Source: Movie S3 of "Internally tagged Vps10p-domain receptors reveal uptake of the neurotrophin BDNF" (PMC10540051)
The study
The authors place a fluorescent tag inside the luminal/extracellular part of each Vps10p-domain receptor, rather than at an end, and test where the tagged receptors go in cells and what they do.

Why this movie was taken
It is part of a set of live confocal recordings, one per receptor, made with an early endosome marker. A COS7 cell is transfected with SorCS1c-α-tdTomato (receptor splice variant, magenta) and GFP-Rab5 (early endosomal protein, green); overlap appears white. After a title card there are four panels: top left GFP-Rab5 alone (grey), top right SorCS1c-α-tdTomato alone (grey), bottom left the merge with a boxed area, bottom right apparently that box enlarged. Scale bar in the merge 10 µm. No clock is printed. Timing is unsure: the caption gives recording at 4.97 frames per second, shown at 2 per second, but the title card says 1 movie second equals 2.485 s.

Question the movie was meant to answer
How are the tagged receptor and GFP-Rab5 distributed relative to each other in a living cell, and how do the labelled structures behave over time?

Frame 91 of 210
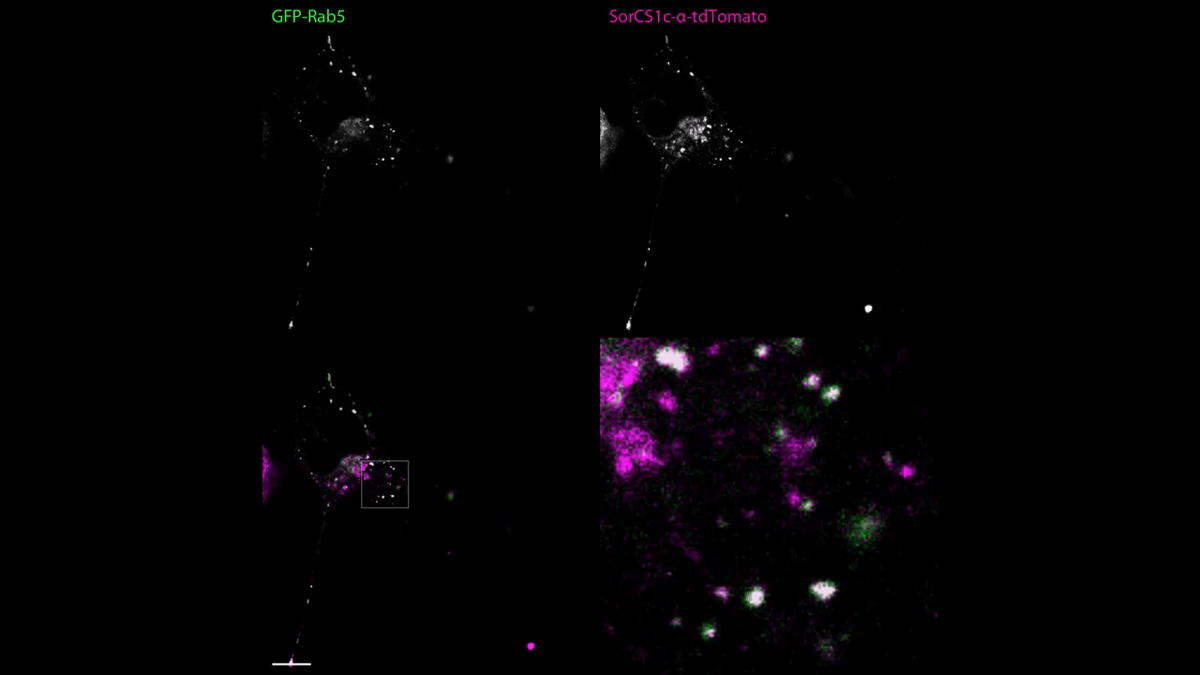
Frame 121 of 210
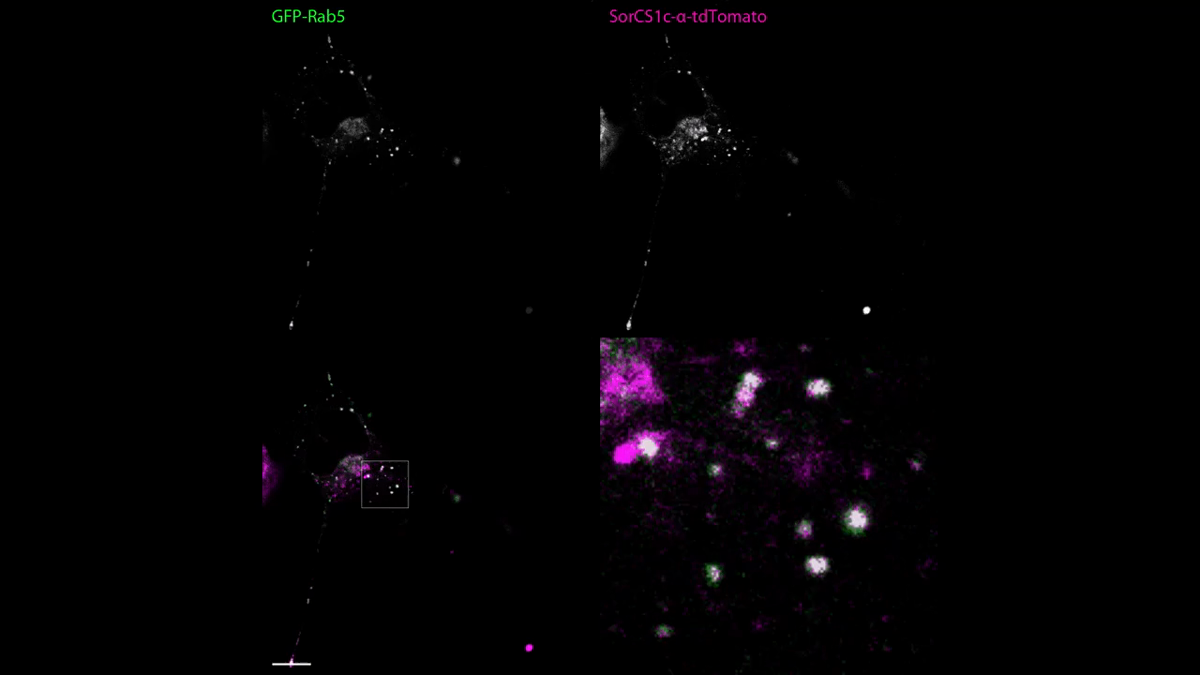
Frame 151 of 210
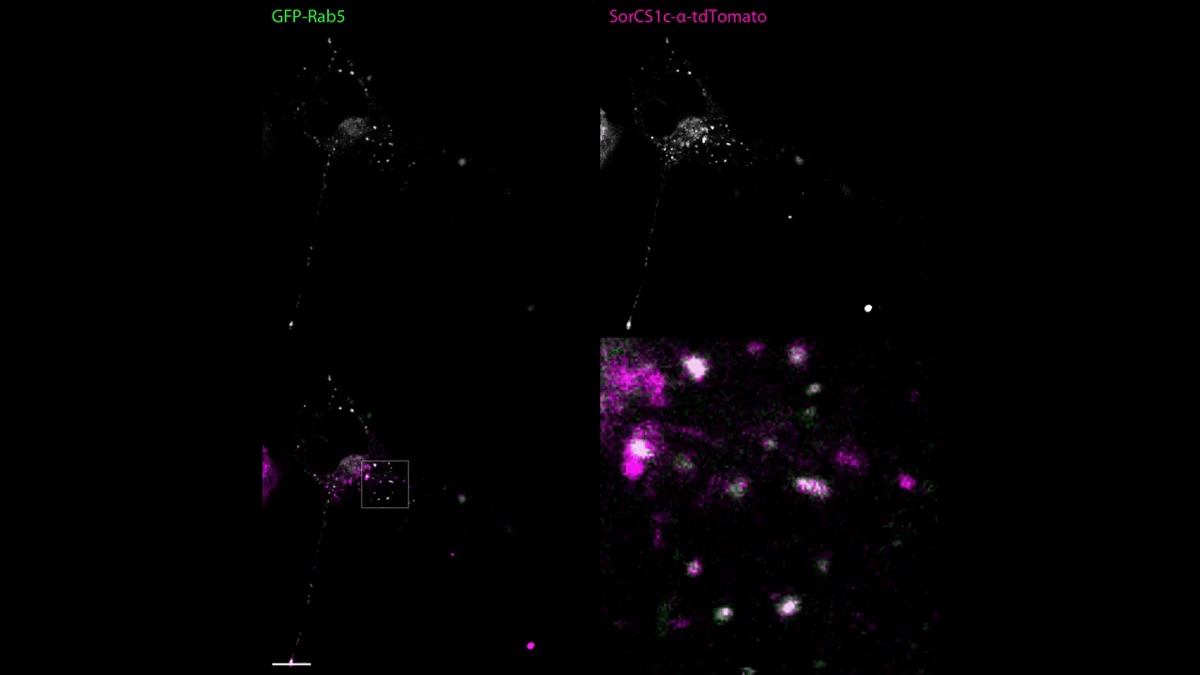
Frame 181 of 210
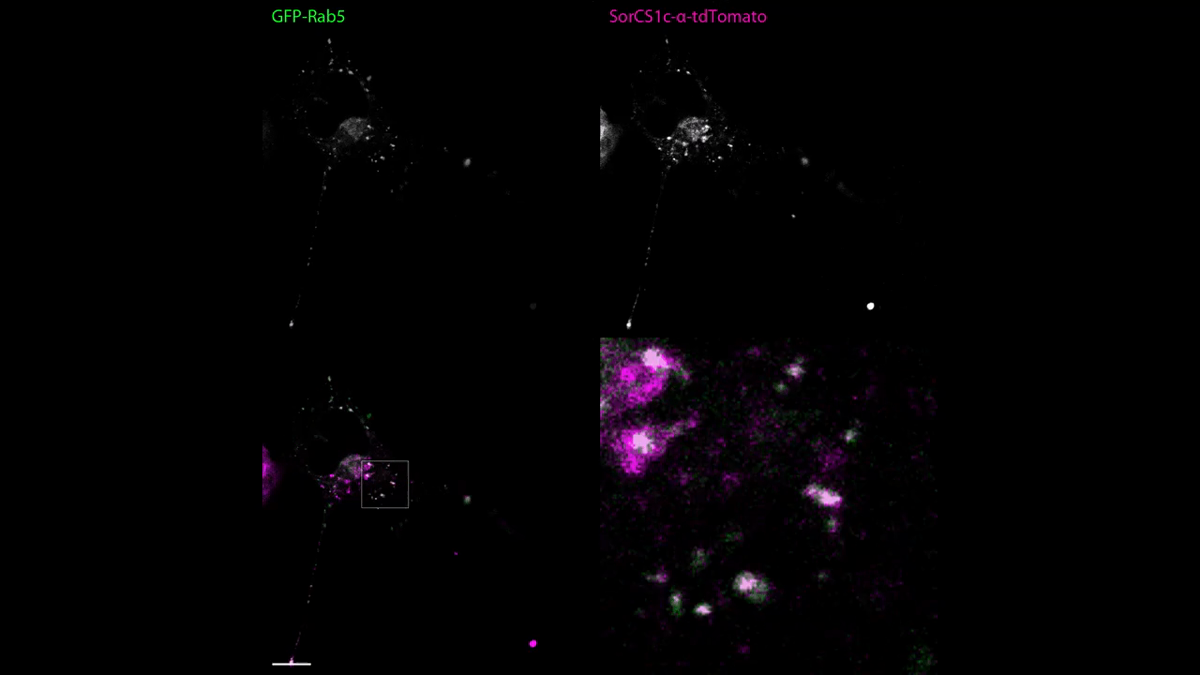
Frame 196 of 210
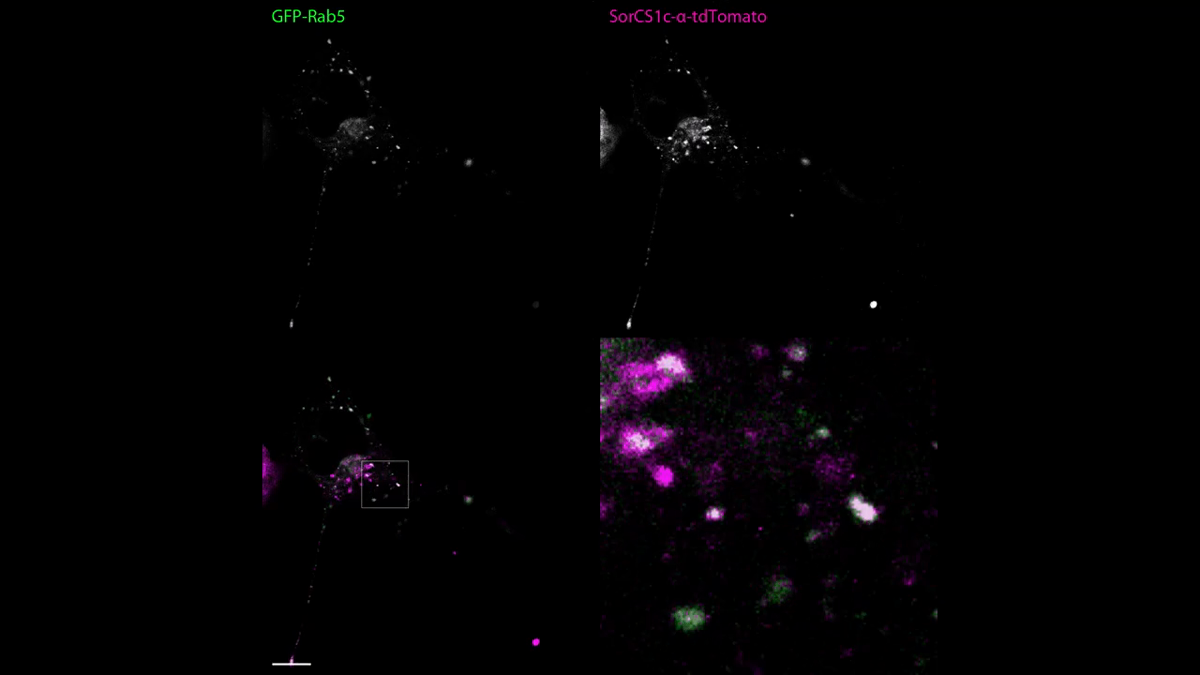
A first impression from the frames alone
Receptor-rich, Rab5-poor body and double-labelled endosome stay paired, turn about each other, then separate without mixing. Seen: a compact SorCS1c body with little Rab5 sits beside a SorCS1c/Rab5 endosome in the successive images from 106 to 166, under 1 µm apart. The pair rotates, looks less compact at 181, and by 196 a similar body lies about 1.5 µm away while the endosome keeps both labels. Established: early endosomes contact late endosomes, lysosomes and Golgi-derived carriers, and contact need not lead to full fusion. Inference: the pair may be a tether or kiss-and-run site where receptor is handed over between compartments. The identity of the body at 196 is only probable.

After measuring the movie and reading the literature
Two receptor-carrying compartments pair up, then perhaps part
In one cell, a receptor-filled body lacking the early-endosome marker stays within a micrometre of a marker-bearing endosome for five or six successive images, moving with it and with the material around them, and then probably leaves.

SorCS1c is a sorting receptor that cycles between Golgi, endosomes and cell surface, so some of its compartments should carry the early endosome protein Rab5 and others not. The first reader saw one of each kind stay together, turn and part. This is one pair in one cell.

What is missing comes first. Depth, a third marker and receptor transfer cannot be tested in this film. The one control that could be added speaks against a specific link: with both partners masked out, the surrounding receptor patch moves in step with each of them (0.68, 0.69) almost as well as they move with each other (0.74).

The pairing itself is in the pixels. The film contains ten distinct images. From 106 to 166 a compact receptor-rich body lies 0.70-0.91 µm from an endosome with both labels, and is still 0.82 µm away, but dim, at 181. Green in the body is 8-10% of red, no more than a receptor-only object shows, so it has no detectable Rab5. Both labels coincide in the endosome within 0.03 µm, which rules out a colour shift. Uniformly shifted Rab5 positions stay this close through the run in 0.3% of trials, but crowding makes that figure too kind. Turning is a swing of about 40 degrees.

Two amendments: the body was already in place at 91, and the endosome came into view beside it at 106. The parting is less certain, since the body dims at 181 and the object at 196 is smaller and 1.2 µm away. The old place is empty, which favours departure, but a new object entering focus is possible.

Non-mixing is half supported: Rab5 did not spread into the body, while receptor transfer is hidden by near-saturation.

Most likely the two compartments are confined or carried together, with or without docking. Unrelated neighbours in a crowded patch are the main rival; a domain pinching off is possible. None of five other movies shows the full sequence: the Sortilin film offers a loose resemblance at chance level, SorCS1b is at chance, three could not be tested.

The source prints the pair without comment in two images of Fig. 5, whose arrows call other neighbours fusion and fission; its times give 1.24 s per image, so the pairing spans about 5-6 s. SorCS1c-α partly overlaps Vps35, Rab9 and Golgi markers, so Rab5-poor receptor bodies are expected.

Such encounters are known: Rab5 vesicles dock at SNX1 endosomes for seconds and leave (PMC9359993), and recycling endosomes touch early endosomes without fusing (PMC10511057). Only the cargo would be new. Interest is low.

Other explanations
1. Neighbours in a crowded patch, perhaps at different depths, with no relation to each other. For: patch motion 0.68-0.69; runs of 6-7 in 3% of shifted trials of the looser detector, whose excess sits largely in this patch; dimming at 181. Against: 0.3% under the strict null. About 0.32.
2. One endosome with a Rab5-poor receptor domain that pinches off. For: authors read similar neighbours as fusion and fission; smaller object at 196. Against: body visible at 91 without a Rab5 peak, although the endosome may have been out of focus. About 0.12.
3. Channel lag or offset. Against: centres agree within 0.03 µm. About 0.01.
Separate question: the 196 object may be another body coming into focus (about 0.3), which would remove the separation but not the pairing.

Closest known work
Nearest: PMC9359993 (passages opened). Rab5 vesicles dock on SNX1 sorting endosomes and leave, in worms and HeLa cells, with residence times in about 4 s intervals in HeLa and evidence of cargo transfer. Same: a Rab5 structure beside another endosomal compartment for seconds, then apart. Differs: defined partner, many events, gene knockouts; not SorCS1.
PMC10511057 (passages opened): MON2/RAB4B recycling endosomes approach SNX3 early endosomes, touch, do not fuse, withdraw. Differs: markers, cargo.
PMC8186482 (abstract only): tethering and kiss-and-run of late endocytic organelles in HeLa cells.
PMC10540051 (source, opened): fusion and fission of SorCS1c/Rab5 spots arrowed in Fig. 5, not this pair.
Left as new: only that one candidate pair involves SorCS1c; no paper found in seven searches describes that.

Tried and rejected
Stage drift: too small. Channel offset: none. Repeated frames: mapped. Bleaching: cell-wide Rab5 falls about 17% from 106 to 196 against 27% in the endosome, too close to read as loss. Pair excess by shifted Rab5 positions (47 against 16) is confounded by the diffuse patch and not used. Correlated steps as proof of a tether: rejected, because the masked patch moves likewise; that patch centroid is noisy, so it weakens rather than excludes a tether. A stricter body list finds this as the only long-lasting pair.

